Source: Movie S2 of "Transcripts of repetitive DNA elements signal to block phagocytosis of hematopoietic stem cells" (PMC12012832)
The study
The authors film living zebrafish embryos to see how macrophages deal with newly formed hematopoietic stem and progenitor cells (HSPCs), and test small molecules and gene knockdowns or knockouts that may change these contacts. Earlier work had described macrophages either engulfing a whole HSPC or taking only a small portion of it and leaving it alive.

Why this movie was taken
It shows an embryo treated with DL-PPMP, one of the small molecules tested. By the general methods, compounds were added at 48 hours post-fertilization for 24 h, and embryos were imaged live at about 3 days, mounted in agarose with anaesthetic. Per the caption, red is Mpeg (macrophages) and green is Runx1 (HSPCs). One main view with a grid; the small box at lower left is an overview of the same field. The printed clock runs from 0 to about 4 min 43 s over 15 frames, about 20 s apart. Grid spacing, scale and exact body region are not stated for this movie.

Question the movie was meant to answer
How do macrophages and HSPCs behave towards each other in a DL-PPMP-treated embryo, and what becomes of the HSPCs during the recording?

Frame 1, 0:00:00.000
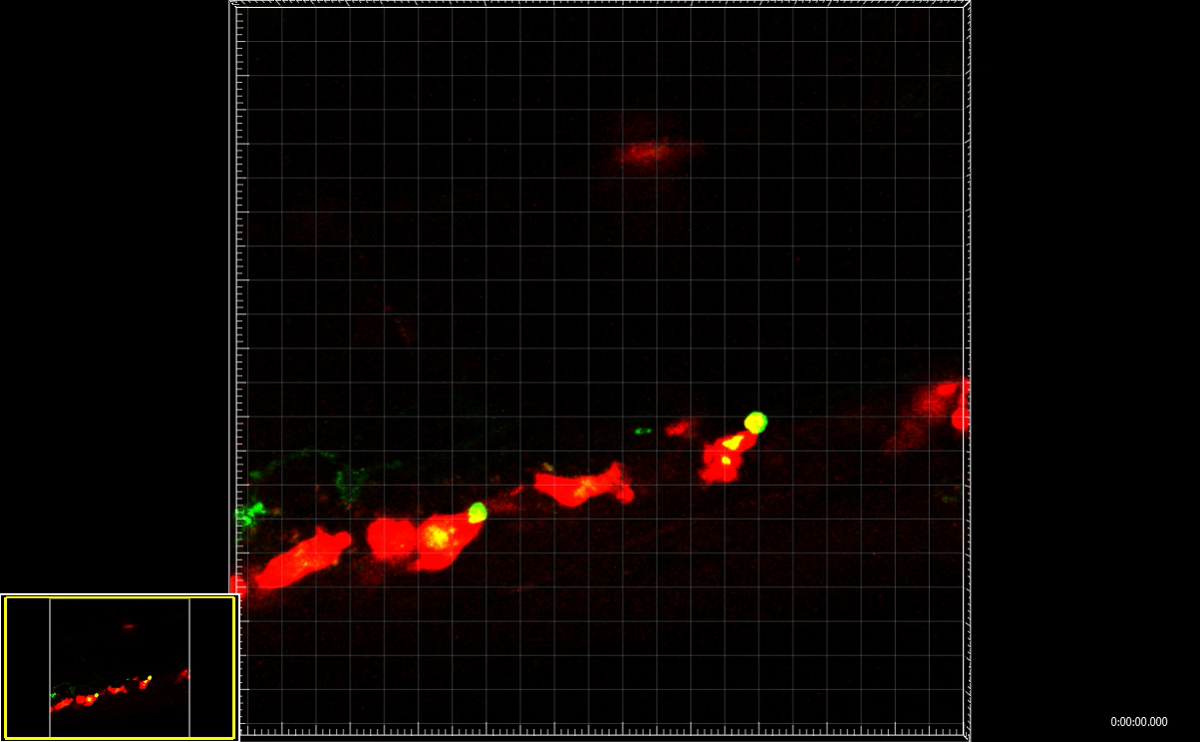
In this embryo, macrophages (Mpeg) patrol the tissue where newly formed HSPCs (Runx1) settle. At about 3 days this is probably the caudal hematopoietic tissue, though the region is not stated. Earlier work sorted their meetings into prolonged contact, removal of a small piece that leaves the HSPC intact, and engulfment that destroys it, so these contacts help decide which clones survive [PMC9524573]. DL-PPMP inhibits glucosylceramide synthase and can raise ceramide, as shown in glioma cells [PMC3646759]. The experiment asks whether it shifts the balance between sparing and eating.

Macrophages already dominate the scene, strung along an oblique band that probably follows a vessel. Two touch round Runx1-bright bodies. The compact one toward the right has such a body at its tip and two smaller bright inclusions within its outline, which suggests it has already taken up HSPC material. The tip body carries signal from both markers with a thin Runx1-only rim, so it could be an HSPC being wrapped or a piece already taken.

A second macrophage, two-lobed and perhaps really two cells pressed together, overlaps about half of a smaller round body at its tip and holds a grainy Runx1 patch. The middle macrophage, lying between these two, carries a weaker patch. Overlap could also mean cells stacked in depth. Few intact, free HSPCs are visible; the remaining Runx1 signal is mostly weak and fragmented.

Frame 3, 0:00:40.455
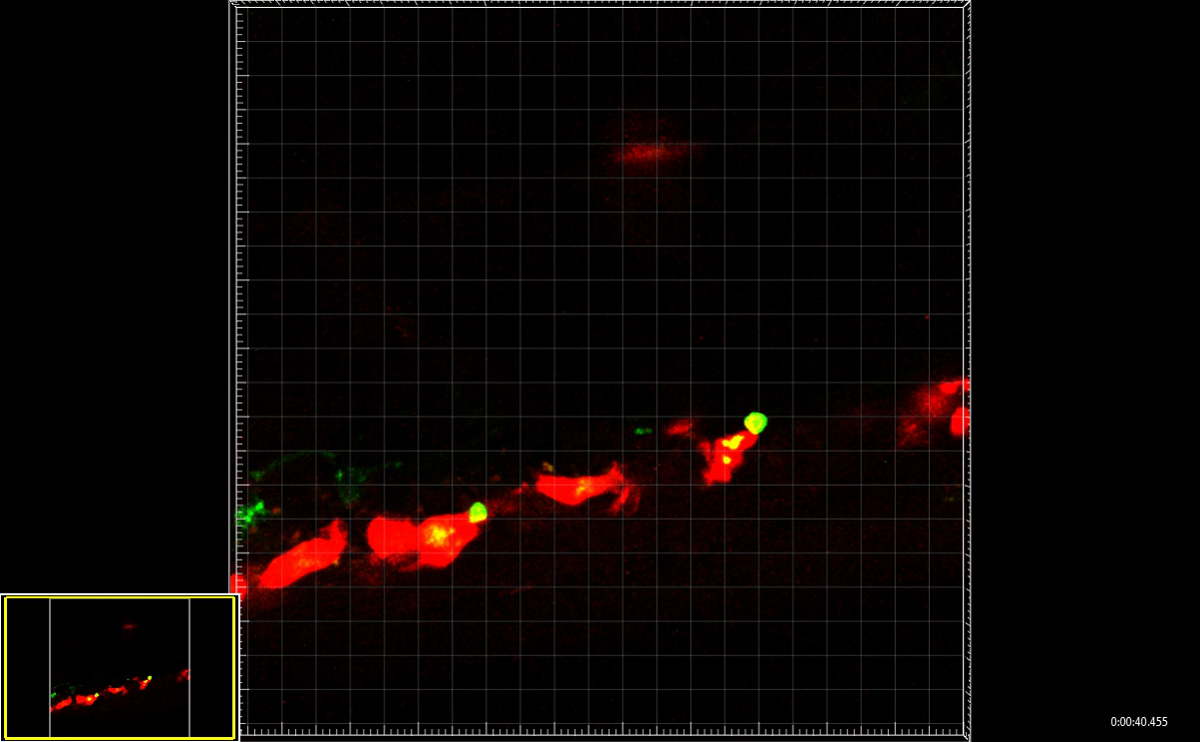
The macrophages remodel their edges while the Runx1 bodies at their tips stay where they are. Within 40 s the middle macrophage turns a blunt knob, on the end facing the compact macrophage, into thin, splayed processes. The far-left macrophage starts with two prongs, curls them around a small dark space and then merges them into one narrow, upturned end, as a folding ruffle would. Changes this fast fit actin-driven protrusion and retraction, so these DL-PPMP-treated macrophages remain motile at their margins, though their bodies barely move.

The compact macrophage also thins and becomes more ragged on the side away from its tip, yet its round Runx1 body and two inclusions keep their places. The tip body shows somewhat less Mpeg overlap than at the start. The macrophage's membrane could be sliding off it, but Mpeg signal also fades elsewhere, so bleaching may explain part of this.

The second macrophage keeps its tip body. Its internal Runx1 patch dims by roughly a sixth, and so does weak Runx1 signal outside any macrophage, which points to reporter fading rather than digestion. These are lasting associations, not brief touches, and no new uptake or release is visible.

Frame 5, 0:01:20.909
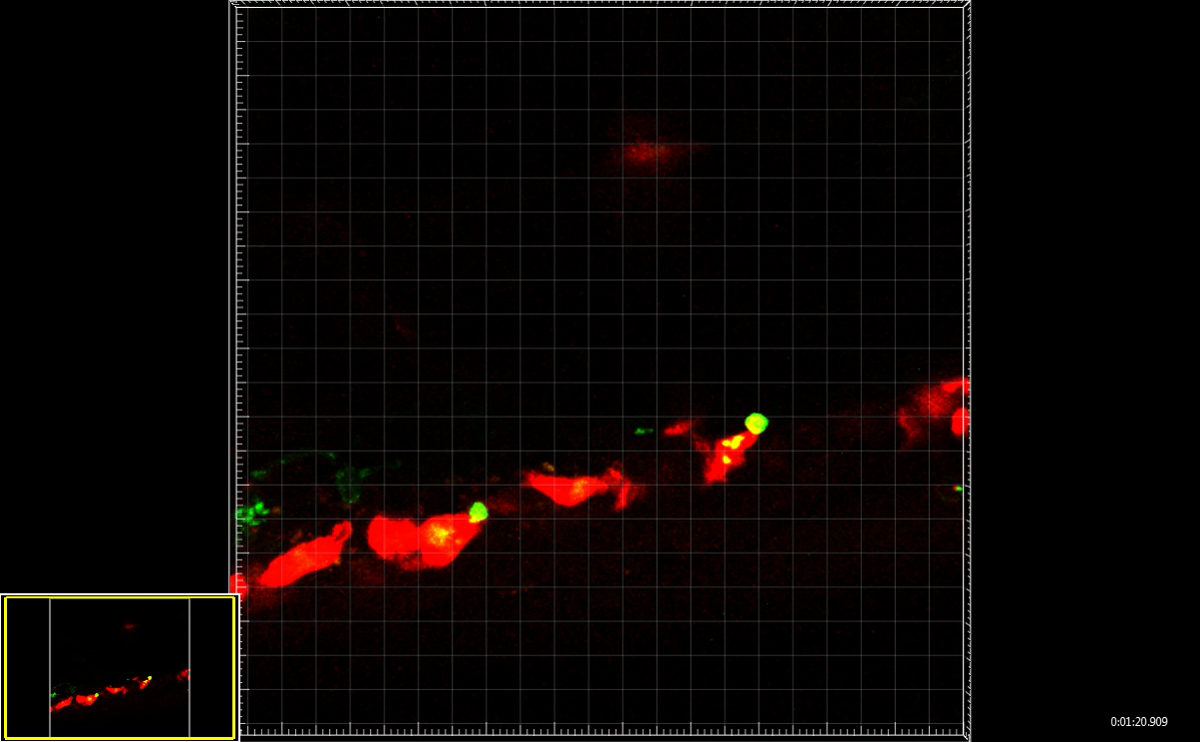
The macrophages keep probing with their margins, so touching HSPC material does not stop them from remodelling. The middle macrophage extends its end facing the second macrophage into a short, pointed protrusion, while its splayed processes at the opposite end persist. It is therefore active at both ends, probably by actin-driven protrusion, rather than migrating in one direction. The compact macrophage sends a short process toward the small Mpeg fragment beside it.

The second macrophage now strongly overlaps only about a fifth of the smaller Runx1 body, down from about two fifths 40 s earlier, although its edge still touches the body. It may be peeling off, but general fading of Mpeg would shrink the bright overlap too. The larger body on the compact macrophage stays in place, and that cell's two inclusions remain separate. Neither round body is drawn further in or carried away, so any uptake is either paused or slower than the edge movements.

A tiny spot flares below the far-right macrophages with Runx1 and Mpeg signal side by side. It is too small to be an intact HSPC; it could be macrophage-associated debris or a particle coming into focus.

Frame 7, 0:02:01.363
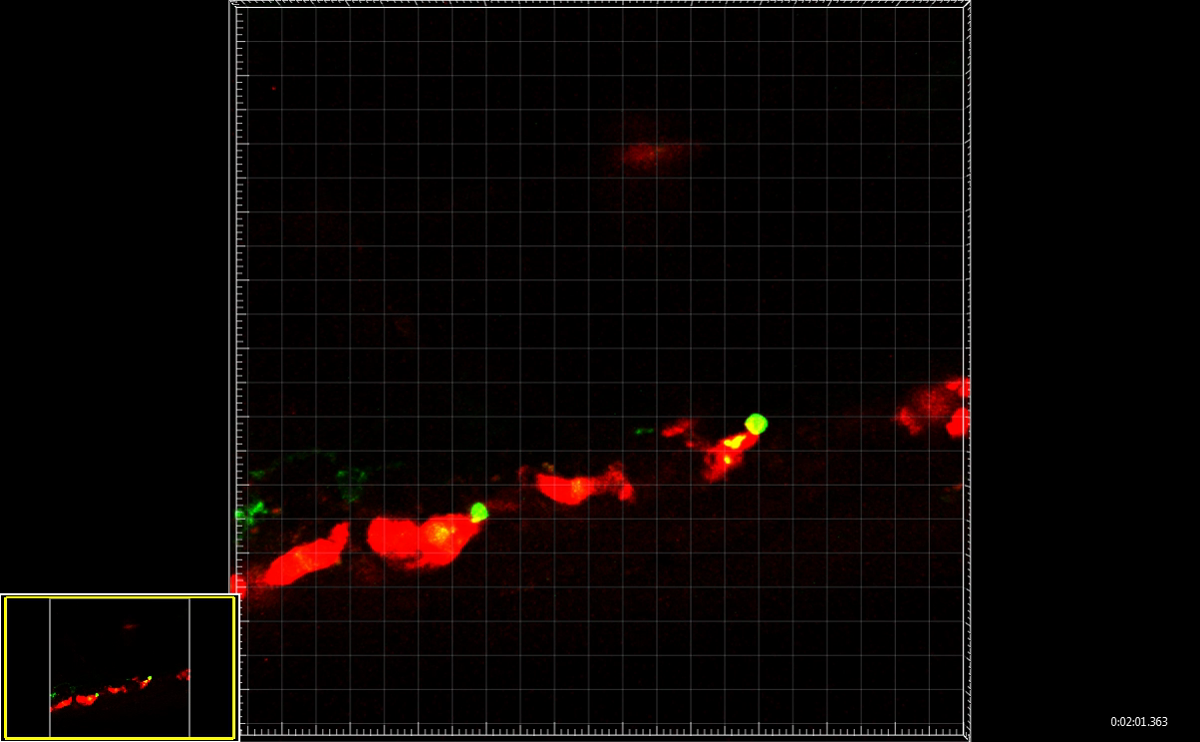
The macrophages keep turning over their protrusions without migrating or visibly taking up either round Runx1 body. The middle macrophage pulls in the pointed protrusion it had just extended toward the second macrophage, leaving a rounded end, while its opposite end stays out but draws its splayed processes together. That reversal within 40 s fits exploratory, actin-driven probing that found nothing to hold it there. The compact macrophage's short process now nearly reaches the neighbouring Mpeg fragment along a faint, beaded bridge, so the fragment is probably an outlying part of the same cell.

The compact cell's body grows patchier, with a rounded dark gap that could be a vacuole or a space between folds. Its two inclusions persist, and its tip body stays round and attached. On the second macrophage, strong Mpeg overlap shrinks further, to a narrow strip along the near side of the smaller body, while the two remain in touch. Thinning macrophage cover and bleaching would both give this; uptake is not visibly advancing.

The tiny spot below the far-right macrophages turns mostly Mpeg-positive and then fades where it was. It does not drift past, so it may be moving in and out of focus.

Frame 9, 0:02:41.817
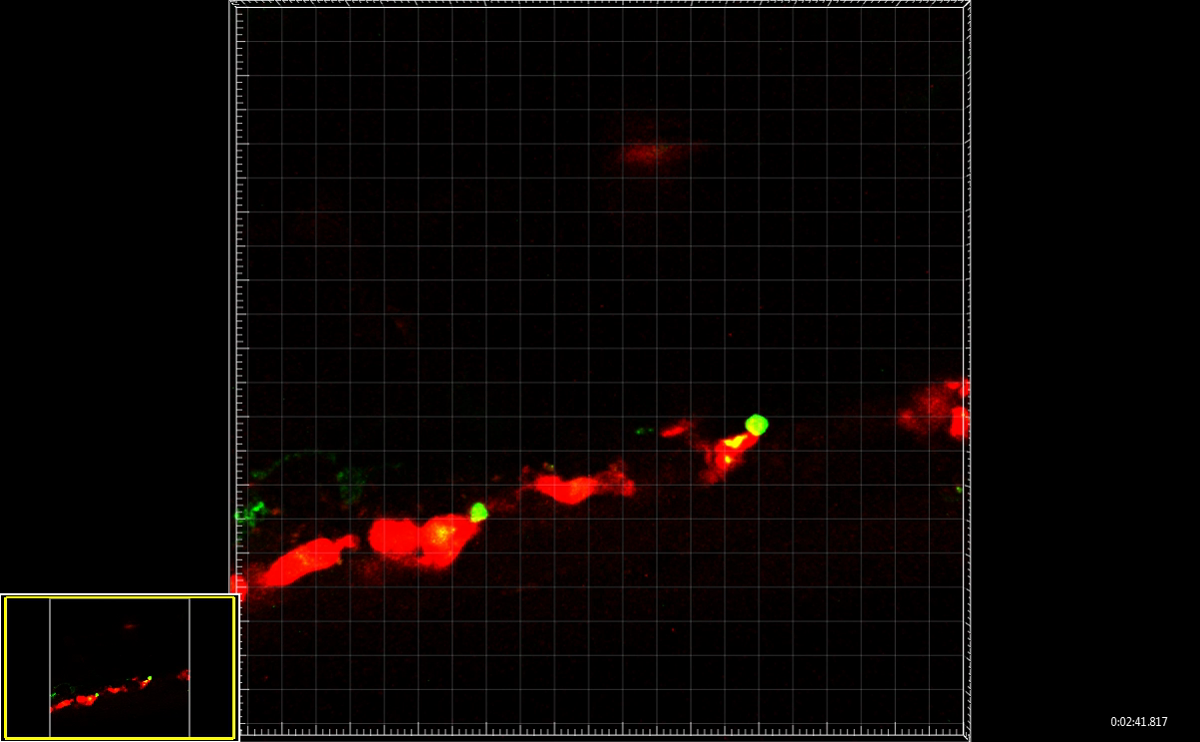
The macrophages now reshape most where they border one another, while the round Runx1 bodies stay in place. The far-left macrophage swings its upturned end down into a narrow process pointing at the second macrophage, and the gap between them narrows but remains. Reorienting a protrusion within 40 s again fits rapid actin remodelling with little body movement.

The second macrophage's waist, partly filled over the previous minute, opens again to about the cleft it had at the start. Only the lobe nearer the tip body holds the Runx1 patch. Two touching macrophages would behave this way, and so would one cell relaxing and tightening its waist; nothing shows that it is dividing.

The small Mpeg fragment beside the compact macrophage keeps its size as a slim rod, still linked to that cell by only a faint trail. Both tip bodies stay attached, and the inclusions persist, so neither engulfment nor release has visibly progressed.

The tiny spot below the far-right macrophages lights up in Runx1 again at the same site, so it is probably lingering debris or a small process rather than a passing particle.

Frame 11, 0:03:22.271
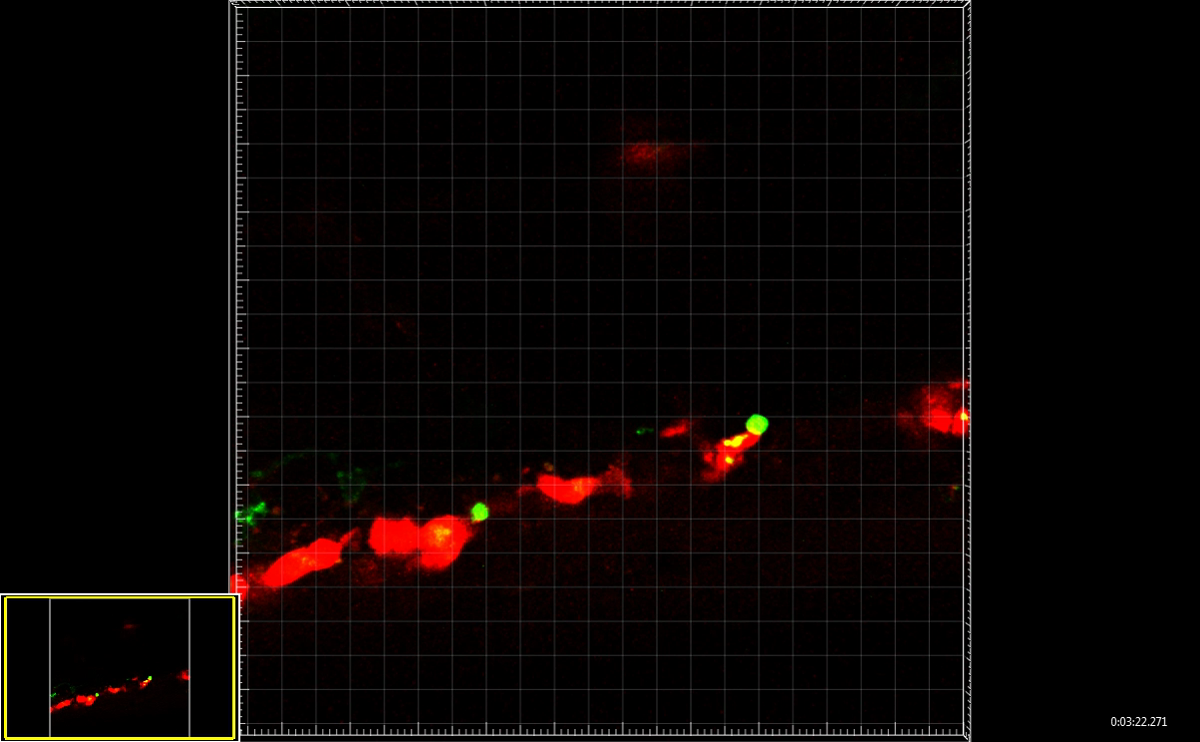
The second macrophage pulls its main body away from the smaller Runx1 body. Forty seconds ago its bright edge still touched; now dim space about half a body-width wide separates them. The Runx1 body neither follows nor breaks up, and the macrophage keeps its internal Runx1 patch. Retraction this fast fits actin-driven withdrawal of the leading end. A fading signal alone would not move the macrophage's sharp edge back this far. The body is therefore not being eaten here, although faint Mpeg signal still lies beside it and may be a thin remaining tether. Whether the patch was bitten from this body earlier cannot be seen.

The compact macrophage behaves differently, keeping its tip body and inclusions. The far-left macrophage sharpens its process into a thin spike without bridging the gap to its neighbour, and the second macrophage's cleft hardly changes.

At the far-right edge, a macrophage extends a broad lobe toward the compact one, and a dark line soon separates the lobe from the part behind it. A small Runx1-bright spot comes into view in that rear part, not in the new lobe. It is far smaller than the round bodies, so it is probably ingested material, though overlap in depth remains possible.

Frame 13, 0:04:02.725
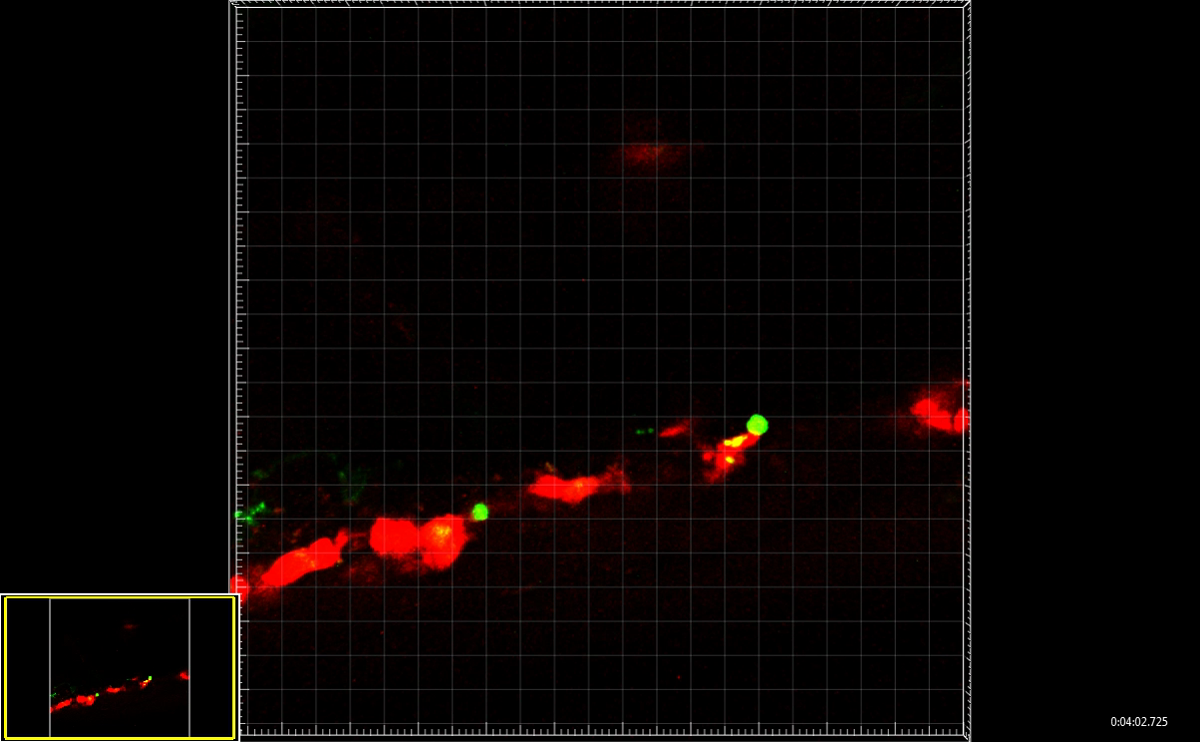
The second macrophage stays withdrawn from the smaller Runx1 body, so its retreat was not a momentary flicker. The space between them widens to about two thirds of a body-width and then narrows slightly. The Runx1 body does not follow. Faint Mpeg signal bridges the space, which suggests the macrophage may still hold the body by a thin process; alternatively the body is anchored to the tissue. The compact macrophage, in contrast, stays in contact with its round body and retains both inclusions.

The far-left macrophage first hooks its process and then shortens the thick part to a blunt tip, from which a faint thread spans the gap to the second macrophage. This may be a first touch between the two cells, though overlap in depth could look the same. The second macrophage narrows at its waist, with no sign of the two lobes moving apart. The middle macrophage pushes its end toward this pair again.

The far-right lobe spreads further as the fainter Mpeg haze around it declines, so the cell is probably flowing into view. The small Runx1-bright spot behind it vanishes within about 20 s, too fast for digestion; it probably left the field or focus.

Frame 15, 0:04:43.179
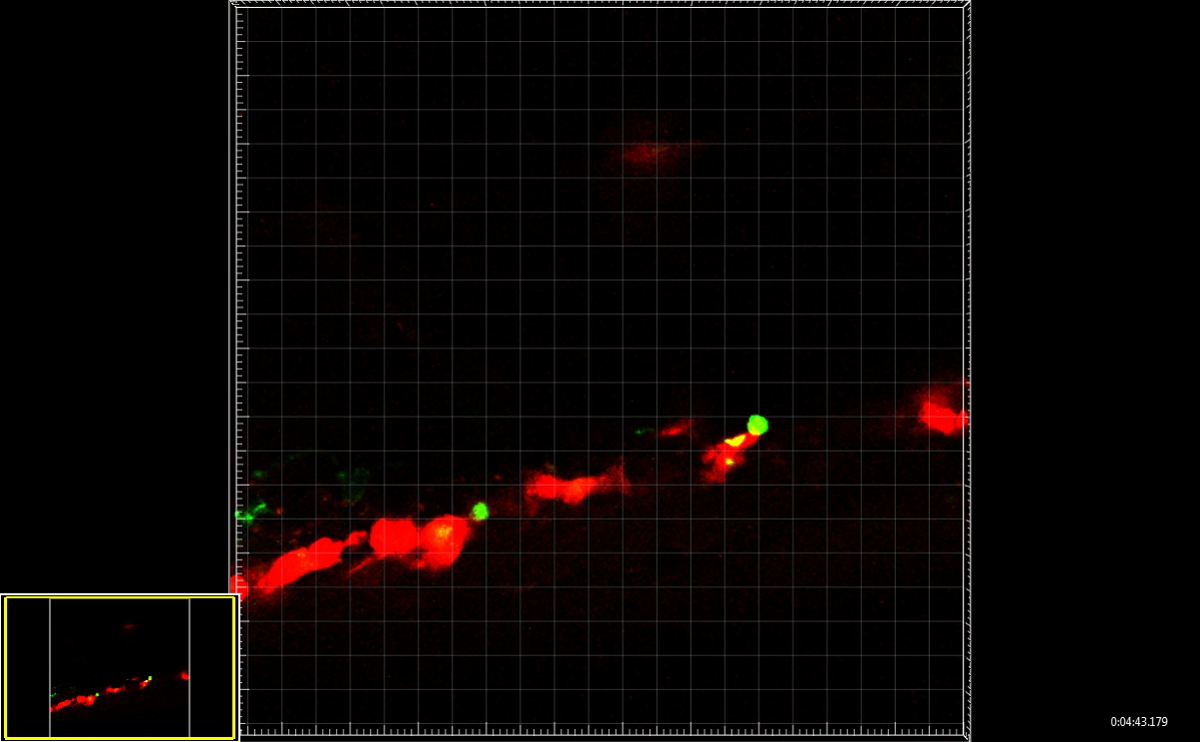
The neighbouring macrophages at the left now reach firmly toward each other. The far-left macrophage thickens the faint thread into a narrow, beaded process that all but closes the gap, and the two-lobed macrophage sends a thin spike back from its underside. Both are probably exploratory, actin-driven protrusions; whether the membranes touch is not resolved. The cleft between the lobes stays narrow without splitting, which again argues against division. The middle macrophage's end facing this pair becomes broader and more ragged.

The second macrophage creeps slightly back toward the smaller Runx1 body, but about half a body-width still separates its bright edge from it, with faint Mpeg between. That body is a little less even in outline; with Runx1 signal fading everywhere, this need not mean damage. The compact macrophage keeps its round body and two inclusions.

Across nearly five minutes, DL-PPMP-treated macrophages stay active and stay near Runx1 material. One keeps its contact and the other withdraws, leaving the round body in place. No HSPC is visibly engulfed or divided. The round bodies may be whole HSPCs or large pieces at the macrophage surface. Without a matched untreated comparison, this cannot be credited to the drug.

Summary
Macrophages survey newly formed HSPCs by touch. In earlier work, such contacts were prolonged touching, removal of a small piece from an intact HSPC, or engulfment that destroyed it [PMC9524573]. In this DL-PPMP-treated embryo, Mpeg-positive macrophages lie along an oblique band, probably a vessel. At 0:00, two of them overlap round Runx1-bright bodies and also contain or overlie Runx1 material.

The macrophages reshape their edges within tens of seconds but barely move their bodies, which fits actin-driven probing. The middle macrophage extends an end by 1:20 and pulls it back by 2:01. The second, two-lobed macrophage has a cleft from the start that partly fills, reopens by 2:41 and narrows its waist later. The far-left macrophage puts a faint thread across to it at 4:02 and a thick process almost against it by 4:43.

The main change is at the smaller Runx1 body. The second macrophage overlaps about half of it at 0:00, progressively less until 2:41, then pulls its main body away by 3:42. The Runx1 body stays behind, with only faint Mpeg linking them. The compact macrophage keeps its round body and two inclusions throughout.

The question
The movie answers this partly. Comparing 0:00, 2:41 and 4:43, both round bodies persist; neither is drawn inward, divided or carried away. One macrophage keeps its contact and the other largely withdraws, so sparing is better supported here than engulfment. The authors caption the movie as DL-PPMP facilitating grooming, meaning piece-taking. Runx1 material within macrophages beside persisting round bodies fits that, but no piece is seen being taken, so the uptake came before filming or is inferred.

The round bodies may be intact HSPCs or large pieces; their viability and later fate are unknown. Five minutes without a matched control cannot show whether DL-PPMP changes the outcome. The study's vehicle-treated movie is filmed minutes apart per frame, too slowly to compare these movements.

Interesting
1. The second macrophage withdraws from the smaller Runx1 body between 2:41 and 3:42, leaving about half to two thirds of a body-width between them. It may be ending a contact that spared the HSPC, or pausing while holding on by a thin tether. Confidence is high for the retraction and low for its meaning. Longer z-stacks with a macrophage membrane marker and an HSPC viability reporter would test it.

2. Runx1 material inside macrophages dims by about half over the movie, but so does weak Runx1 signal outside them. Bleaching explains this without digestion. The steady Mpeg loss over the larger round body could likewise be partly bleaching. Confidence in bleaching is moderate. Filming with fewer exposures, plus an acidity marker for phagosomes, would separate the two.

3. The compact macrophage holds two inclusions close to its round body. They could be pieces taken from that same cell, or remains of another. Confidence is moderate that they are internal and low on their origin. Multicolour HSPC labelling and earlier filming would tell.

